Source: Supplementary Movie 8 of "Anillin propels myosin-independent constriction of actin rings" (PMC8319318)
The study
The authors mix purified proteins in a flow channel, with no cells, to test how anillin, a non-motor protein that crosslinks actin filaments and is enriched in the ring that divides cells, affects actin filaments, bundles and rings. No myosin motor is added.

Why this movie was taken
It follows one anillin-actin ring over time. The ring is made of rabbit muscle actin filaments that are not stabilised with phalloidin and not fixed to the glass. Human anillin-GFP is at 12 nM, with 0.1% methylcellulose in the buffer. Single panel, two overlaid fluorescence channels: anillin-GFP in cyan, rhodamine-actin in magenta; where both are strong the overlay looks pale or white. Only a fraction of the actin is labelled (about 1:10), so filaments can look patchy or speckled. Imaged on a TIRF microscope. The printed clock runs from 00:00 to 26:10 (read as min:s), 150 frames, so about 10.5 s apart if evenly spaced. Scale bar 1 µm.

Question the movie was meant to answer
What happens over time to the ring's size and shape, and to the anillin and labelled actin along it?

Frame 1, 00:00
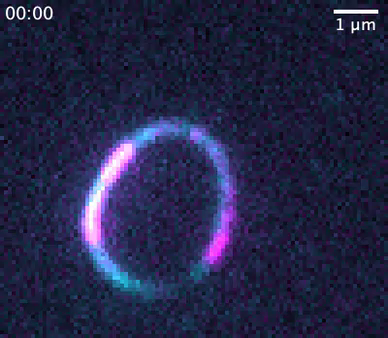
Anillin is holding actin filaments together in a closed or nearly closed loop about 3.5 by 4 µm across its outer edges, roughly 10.4 µm around along its midline, with no motor present. Actin filaments are stiff over several micrometres, so bending them this tightly costs elastic energy; anillin's crosslinks between overlapping stretches must pay that cost and keep the loop from springing open. In dividing cells anillin sits in the cytokinetic ring alongside myosin, usually credited with the constricting force. Here the filaments can slide, being unanchored, and can lose subunits, lacking phalloidin, so the experiment asks whether passive crosslinking alone can change the ring. A crosslinker that diffuses along filaments could in principle favour greater overlap and so pull the loop smaller.

At the start the ring is smooth, slightly oval and uneven in composition. Anillin-GFP decorates most of the circumference, strongest with rhodamine-actin along one long arc about 2.6 µm long, probably where more filaments overlap. On the opposite side a short actin-rich segment carries relatively little anillin, and next to it both signals nearly vanish, marking a thin stretch or a gap. Going the other way, a small labelled spot lies about 1.6 µm beyond the long arc. Sparse labelling means dim actin need not be absent actin, but these labelled pieces offer landmarks for following filament sliding or shortening.

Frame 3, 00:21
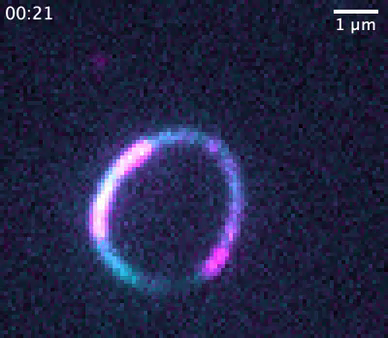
The ring is turning as a unit, which shows that anillin holds its filaments together while leaving the assembly free of the glass. The long arc rich in anillin and actin, the small labelled spot and the actin-rich segment all advance about 10° clockwise, while the ring shifts slightly sideways. Their shared movement argues against filament sliding as the main cause; thermal motion or residual flow is the likelier driver, with methylcellulose probably keeping the ring near the surface.

The ring is also slightly shorter along its original long dimension, by roughly 0.3 µm, with almost no change across it. That could be early contraction, but rotation, bending or tilt of an oval loop could give the same result, so it is only a hint. The actin-rich segment seems to have edged into the thin stretch, whose faint anillin signal now looks more continuous. A little local sliding there is possible, but the labelled segments show no clear shortening.

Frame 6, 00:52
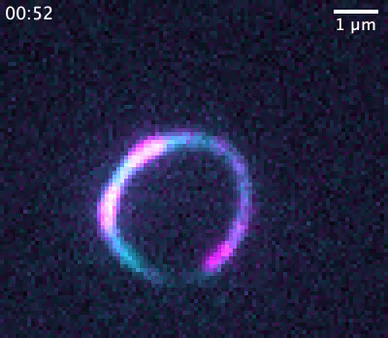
Anillin is keeping the filaments closed in a loop that is becoming rounder and smaller. The ring loses roughly 0.2 µm along its longer dimension while its width hardly changes; bending alone should widen it as it shortens, so this means a loss of perimeter, about 0.35 µm along the midline. The loss runs steadily through the half minute instead of coming in one jump, which makes a brief tilt of the unanchored loop a less likely cause.

Turning has slowed to a few degrees, and the labelled actin segments show no clear shortening, so loss of actin from them is not evident. The lost length seems to leave in two places. The small labelled spot comes about 0.25 µm nearer to the long arc, and the actin-rich segment edges some 0.2 µm into the faint, anillin-poor stretch. Labelled pieces that keep their size while drawing closer fit filaments sliding into greater overlap, although dim actin between them could also be lost unseen. The changing sideways offset between actin and anillin probably reflects movement between exposures, not sorting.

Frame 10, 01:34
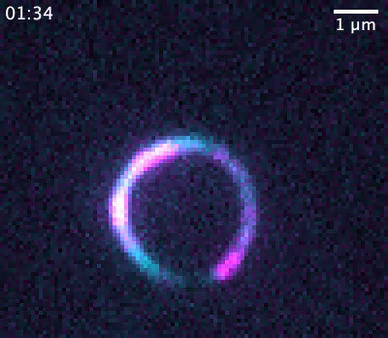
Anillin's crosslinked loop is drawing in along both axes, about 0.12 to 0.15 µm each way and roughly 0.4 µm off its circumference. Rounding an oval cannot shrink both dimensions, so this favours a real loss of perimeter over shape change.

The labelled landmarks place about half of the loss on the side away from the thin stretch. There the small labelled spot moves from about 1.25 to 1.0 µm from the end of the long arc, and the whole path between the arc and the actin-rich segment on that side shortens by some 0.2 µm. The anillin-rich arm and the segment also come about 0.2 µm closer across the thin stretch, while the segment keeps its length of roughly 0.8 µm. Filaments sliding past each other at two joints, with anillin holding the growing overlaps, would explain this; hidden loss of dim actin would look similar. The faint stretch does not brighten, so added overlap is not yet shown there. The ring turns only a few degrees while drifting sideways, so turning and shrinkage look independent.

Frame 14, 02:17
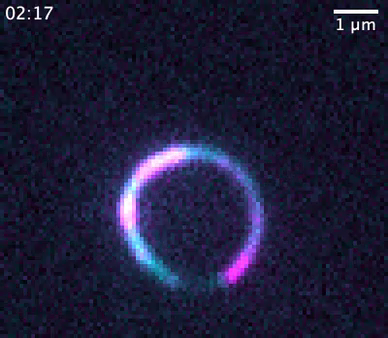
Anillin keeps the loop intact while it goes on shrinking, by about 0.2 µm of perimeter. The ring drifts sideways with almost no turning. The loss now comes mainly from the side away from the thin stretch: the small labelled spot closes from about 1.0 to 0.85 µm from the end of the long arc, so filaments are probably still sliding into overlap at that joint. The actin-rich segment meanwhile stays at nearly the same distance from the long arc across the thin stretch, so that joint seems to have paused.

The ring's shape changes most near the thin stretch. The anillin-rich arm leading into it is straighter, giving the ring a slightly tapered outline there. Actin's stiffness would probably straighten filaments where few neighbours and crosslinks hold the curve, so this may be the ring's weakest region. Anillin-GFP is more distinct toward that arm's end, which could mean local binding, sliding or a different height in the TIRF field. The segment still keeps its length, so loss of actin from it remains unsupported.

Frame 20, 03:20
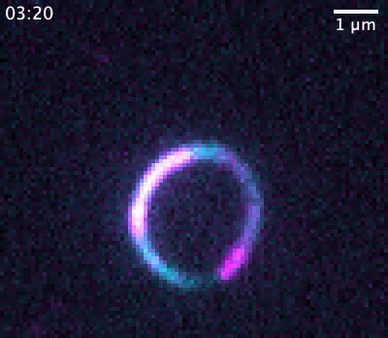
Anillin's crosslinked loop draws in again, mostly across its width: it narrows by about 0.3 µm while its other dimension stays nearly the same, some 0.45 µm off the perimeter. Much of the narrowing comes in one step around 02:38, when the ring briefly lengthens the other way. That looks like partial deformation, but the length then relaxes while the width stays small, favouring real perimeter loss.

The site of loss has moved to the thin stretch. The gap there between the anillin-rich arm and the actin-rich segment shrinks by roughly 0.3 to 0.5 µm, while the segment keeps its length of about 0.8 µm. On the other side the labelled spot gains only about 0.1 µm on the long arc. Sliding at the thin stretch fits, though no bright overlap shows it directly. The arm now curves smoothly and the actin-rich segment lies straight, meeting the thin stretch at a corner, so the straight arm I noted was temporary, but the region still looks like a flexible joint. The dimmer waist between the two labelled halves of the long arc has partly filled, from about 0.7 to 0.8 of their brightness, perhaps by local sliding.

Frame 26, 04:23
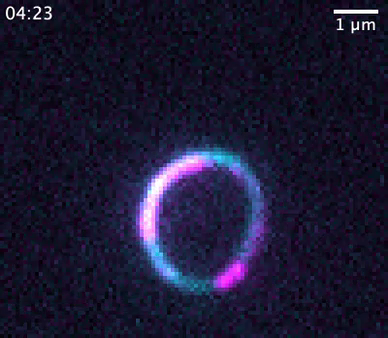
Anillin's crosslinked loop shrinks a little more, and the lost length now comes almost entirely from one place. The ring narrows by about 0.2 µm and hardly changes the other way, roughly 0.35 µm less perimeter. Between the long labelled actin arc and the actin-rich segment, the path through the thin stretch shortens by roughly 0.3 µm, whereas the path between them around the other side hardly changes. Both labelled stretches keep their lengths, so the long arc covers more of a smaller circle.

That pattern favours filaments sliding into greater overlap at the thin stretch over general disassembly, although unlabelled actin could be lost there unseen. The actin-rich segment swings about 8 to 10° clockwise, more than the long arc, so this is not just whole-ring turning. The anillin-rich arm, whose tip lay some 0.6 µm short of the segment a minute ago, now nearly touches it. The faintest part between them has thus almost closed, without anillin brightening along the arm itself, so denser crosslinking remains inferred. The segment stays straight, still a stiff piece at a corner.

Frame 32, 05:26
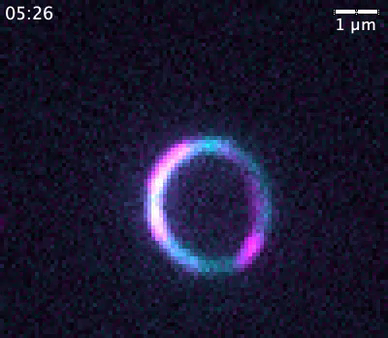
Anillin's crosslinks hold the ring together through a change in turning direction, while contraction is slight at most. The ring stays about 2.9 µm wide and is roughly 0.1 to 0.15 µm shorter the other way, close to the measurement limit. It turns about 15 to 20° counterclockwise, opposite to its first turn and mostly after 05:05. The anillin-rich spot, the long actin arc and the actin-rich segment move round together, so this is mainly whole-ring motion. The reversal suggests thermal motion or drifting fluid, not a driven rotation.

The angle across the thin stretch hardly changes, so the stepwise closing inferred there earlier seems to have slowed or paused. The actin-rich segment keeps its length of about 0.8 to 0.9 µm, giving no sign of disassembly. The long arc looks slightly shorter at its upper end, but actin and anillin are offset by movement between exposures, so I would not read that as lost subunits. Faint anillin still bridges the thin stretch without brightening.

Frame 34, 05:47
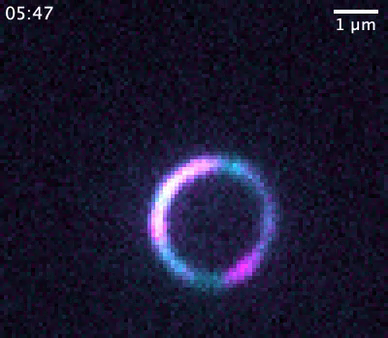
Anillin keeps the loop closed while the free ring turns back, and the slow contraction resumes. The perimeter is about 0.2 µm shorter than 21 seconds earlier, more than the frame-to-frame scatter, though over so short a time it needs the next frames to confirm it. The long actin arc turns roughly 10° clockwise, mostly after 05:37 as the ring also drifts sideways, undoing most of the last counterclockwise turn. Such back-and-forth fits thermal motion or changing flow better than a driven rotation.

The actin-rich segment turns a little further, about 15°, so it gains on the arc and the path between them through the thin stretch shortens by 0.1 to 0.2 µm. That is the direction expected if filaments are again sliding into overlap there, although flexing at the joint would look the same over a single turn. The faint stretch barely brightens with anillin. The segment is about 0.8 to 0.9 µm long and not shortening. The long arc also keeps its length, supporting the view that its apparent shortening reflected motion between exposures, not lost subunits.

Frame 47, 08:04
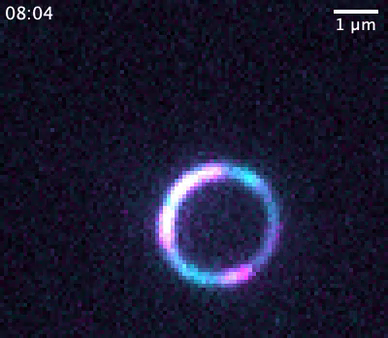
Anillin now joins the actin-rich segment more firmly to its neighbours as the loop contracts again, by about 0.35 to 0.4 µm of perimeter, mostly before 07:00. The segment swings clockwise by some 12 to 15° while the long actin arc barely turns, so the path between them through the thin stretch shortens by roughly 0.4 µm and the path around the other side does not. Relative motion like this points to sliding there.

The segment's leading end has passed the tip of the anillin-rich arm and now overlaps it. Anillin-GFP on the segment rises from about a third to a half of its level on the long arc, and some of that rise comes gradually before 07:01, while the arc stays steady. At 07:12 the whole ring and the empty background jump by some 15% or more in one frame; that part is a change in imaging, not binding. The gradual, local gain is the best evidence so far for a growing, crosslinked overlap. After briefly lying along a flattened side at 06:08, the segment joins a rounder curve, as if the joint had stiffened. It is still about 0.8 µm long, so it shows no loss of actin.

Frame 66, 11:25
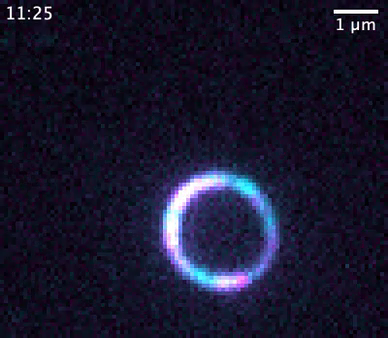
Anillin's crosslinked loop keeps contracting at a slow, steady pace, close to that of the previous two minutes. It loses about 0.5 µm of perimeter in just over three minutes, and its near-circular shape argues against simple bending.

The loss again maps to the former thin stretch. The actin-rich segment creeps clockwise by roughly 5° while the long actin arc turns a few degrees the other way, so on this smaller circle the path between them shortens by about 0.5 µm and the path around the other side hardly changes. The segment still measures about 0.8 to 0.9 µm, so filaments sliding past each other remains the better explanation, though unlabelled actin could be lost unseen.

Anillin-GFP on the segment climbs from about half to 0.7 of its level on the long arc, leaving mainly the trailing end mostly actin, and labelled actin between segment and arc also becomes denser. That fits a growing crosslinked overlap, in which anillin favouring more contact could drive sliding while added crosslinks and tighter filament bending resist it; this balance is a guess.

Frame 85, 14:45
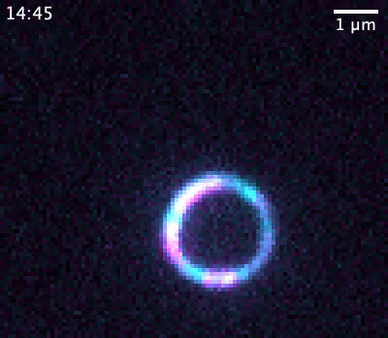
Anillin's loop keeps contracting slowly and is now nearly circular, losing another 0.35 µm or so of perimeter. The actin-rich segment moves roughly 10 to 14° clockwise, mostly between 12:59 and 13:42, while the long actin arc shows no matching turn. The segment gains about 0.3 to 0.4 µm on the arc, so sliding at the former thin stretch explains essentially all of the loss. The segment measures about 0.9 µm and has not shortened.

Anillin-GFP now covers the segment's trailing end and continues beyond it, reaching about nine tenths of its level on the long arc. Filaments there have probably become crosslinked along the whole segment, so it no longer stands out as an anillin-poor joint.

The long arc again shows a dimmer actin waist between two actin-rich halves, with anillin strong across it. This waist was already present at the start and has deepened a little, but the arc has not lengthened, so its halves are not sliding apart. Anillin there may be bound to filaments that carry little label.

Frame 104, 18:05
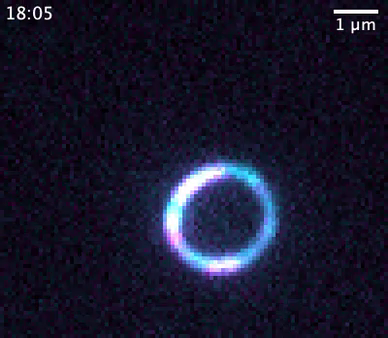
Anillin's loop has nearly stopped contracting. After more than three minutes it is still about 2.5 µm across each way, so any perimeter loss, 0.1 µm or so, is near the measurement limit. The ring becomes oval around 15:38 to 16:30 and is rounder again by 18:05, so that change was reversible flexing or tilt, or movement between exposures, rather than contraction.

The actin-rich segment and the long actin arc keep almost the same spacing, so the sliding inferred at the former thin stretch has paused or become too slow to detect. Neither labelled stretch clearly shortens. Anillin-GFP looks brighter all round the ring from 15:38, but it steps up in a single frame together with the empty background, so this is a change in imaging, not fresh binding. The segment's anillin now matches that of the long arc, so it is no longer a sparsely crosslinked piece. Stiffer, more tightly bent filaments and friction from many crosslinks probably now balance anillin's tendency to increase overlap; a pause before another step is equally possible.

The dimmer waist within the long arc is still recognisable and has not widened, so its two halves hold their places.

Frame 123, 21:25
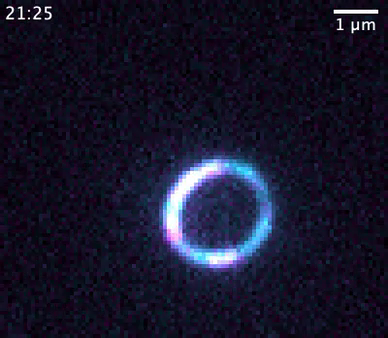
Anillin's crosslinked loop takes one more small step and then comes close to a standstill. It loses about 0.15 µm of perimeter over more than three minutes and stays nearly circular, about 2.45 µm across. It is taller than wide around 18:37 to 19:19 and then rounds up again, so the free ring still flexes or tilts reversibly.

The step happens inside the long actin arc. Between about 19:20 and 20:00 the dimmer waist between its two labelled halves fills in, from about 0.65 to 0.8 of their brightness, and the arc shortens from about 2.6 to 2.4 µm. The two halves have most likely slid toward each other, which accounts for about the whole perimeter loss; losing subunits from the outer ends would shorten the arc but not fill the waist. The actin-rich segment keeps its length and moves no further into the former thin stretch, so the site of sliding has moved again.

Anillin-GFP looks patchier on the side opposite the arc from 20:54, possibly local rebinding or diffusion, but too briefly seen to call lasting redistribution. Filament bending and crosslink friction probably balance anillin's tendency to increase overlap after this step, though that remains a guess.

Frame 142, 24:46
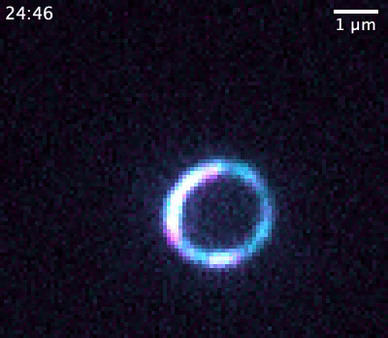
Anillin's crosslinked loop has effectively stopped contracting. It is still near-circular and about 2.45 µm across after more than three minutes, with variations no larger than frame-to-frame flicker. The long actin arc and the actin-rich segment keep their spacing and lengths, so neither sliding at the former thin stretch nor disassembly is resolved. The ring has not sprung open either: its crosslinks still hold the tighter curve against actin's stiffness.

The plateau fits the balance suggested earlier between anillin's drive for overlap and the resistance from filament bending and crosslink friction. The ring now turns and drifts very little, however, unlike the swings of 15 to 20° early on. It may have caught weakly on the glass, which could also hinder contraction, or the flow may simply have quietened; these frames cannot separate the two.

Anillin-GFP's patchiness opposite the long arc comes and goes without a consistent trend, so lasting redistribution there remains unsupported.

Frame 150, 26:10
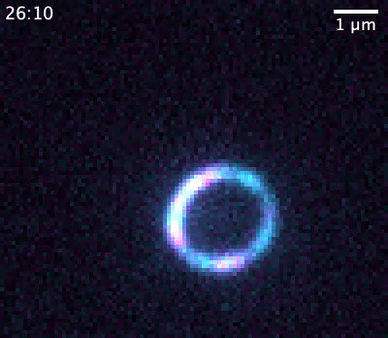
Anillin's crosslinked loop ends on its plateau: over this last minute and a half it stays close to circular and about 2.45 to 2.5 µm across, with no contraction beyond frame-to-frame variation. The long actin arc and the actin-rich segment keep their spacing and lengths, so neither further sliding nor disassembly is resolved, and anillin-GFP still covers the whole circumference without lasting redistribution. The ring also shifts by about 0.1 µm without clear turning, so it is not firmly stuck to the glass, though a loose tether remains possible.

Over the whole movie the loop has gone from about 10.4 to 6.5 µm around its midline, a loss of about 37%, with no motor, mostly in the first 15 minutes and half of it within little more than four. Most of the loss came from the thin stretch between the long arc and the actin-rich segment; roughly a quarter to a third came from the other side, chiefly in the first three minutes as the labelled spot closed on the arc, and a little from within the arc late on. Labelled pieces drew together more than they shortened, which shows filaments sliding into greater overlap. What drove them is not shown: anillin may favour overlap, or may hold on to filament ends that are losing unlabelled subunits and so be drawn along.

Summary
Anillin, a passive crosslinker, holds overlapping actin filaments in a closed or nearly closed loop against their stiffness. With no motor present, the loop contracts from about 10.4 µm around its midline at 00:00 to 8.0 µm at 05:47, 6.8 µm at 14:45 and 6.5 µm at 26:10, a loss of about 37%. Half of that is gone by about 04:15. Across its outer edges the loop goes from about 3.5 by 4 µm to about 2.45 µm. The free ring meanwhile drifts, flexes and turns both ways, probably through thermal motion or flow.

The loss moves between sites. In the first two to three minutes much of it comes from one side, where a small labelled spot closes from about 1.6 to 0.8 µm from a long actin arc. From about 02:30 to 14:00 nearly all of it comes from a thin, anillin-poor stretch on the other side, where a short actin-rich segment slides toward the same arc without shortening. A last small step around 19:20 to 20:00 brings the two halves of the arc closer. Filaments therefore slide into greater overlap. Anillin may favour that overlap, and subunit loss from these unstabilised filaments may help drive it; filament bending and crosslink friction may then stop it. The drive and the stop are inferences.

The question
The ring shrinks by more than a third and changes from oval to nearly circular, quickly at first and then slowing to a plateau. The movie answers this clearly: compare 00:00, 05:47, 14:45 and 26:10. Both dimensions fall and stay small, which excludes simple rounding and makes brief tilt an unlikely explanation.

The molecular changes are answered partly. The segment keeps its length of about 0.8 to 0.9 µm as it approaches the arc, and its anillin rises from about a quarter to nine tenths of the arc's level by 14:45, so an anillin-poor joint becomes a crosslinked overlap. Two sudden gains in anillin brightness, at 07:12 and 15:38, affect the whole ring and the empty background in one frame and are not binding. The lasting labels show sliding but do not exclude disassembly, since a labelled patch can sit inside a filament whose unlabelled tip shortens. The study's bundle movie 5 shows just this kind of case, a dim tail disappearing beyond a bright patch that remains. No image shows the driving force directly.

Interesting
First, the actin-rich segment begins anillin-poor and is largely covered by 14:45. In other work anillin prefers actin bundles over single filaments (PMC12402178), so overlap may recruit it. I am confident of the local gain, which also appears relative to the long arc, but only moderately of this cause. Two-colour filaments with calibrated anillin intensity would show whether binding follows overlap.

Second, contraction happens at separate joints in turn: beside the labelled spot, then at the thin stretch, then within the arc. Stretches with few crosslinks may slide most easily, so a ring's initial gaps could set its rate. Theory predicts that passive crosslinkers able to stay on shrinking filament ends can turn disassembly into sliding and contraction (PMC1936222). Confidence is moderate, from one ring. Tracking densely speckled filaments in many rings, with and without phalloidin, would test how much of the sliding needs disassembly.

Third, the ring stalls near 2.45 µm without springing open, soon after the thin stretch has closed. This could be a force balance, frictional arrest, an end to disassembly or loose attachment to the glass; I cannot choose between them. Washing out anillin should test whether crosslinks hold the curve, while varying anillin, methylcellulose and surface coating would test the drive, filament crowding and attachment.

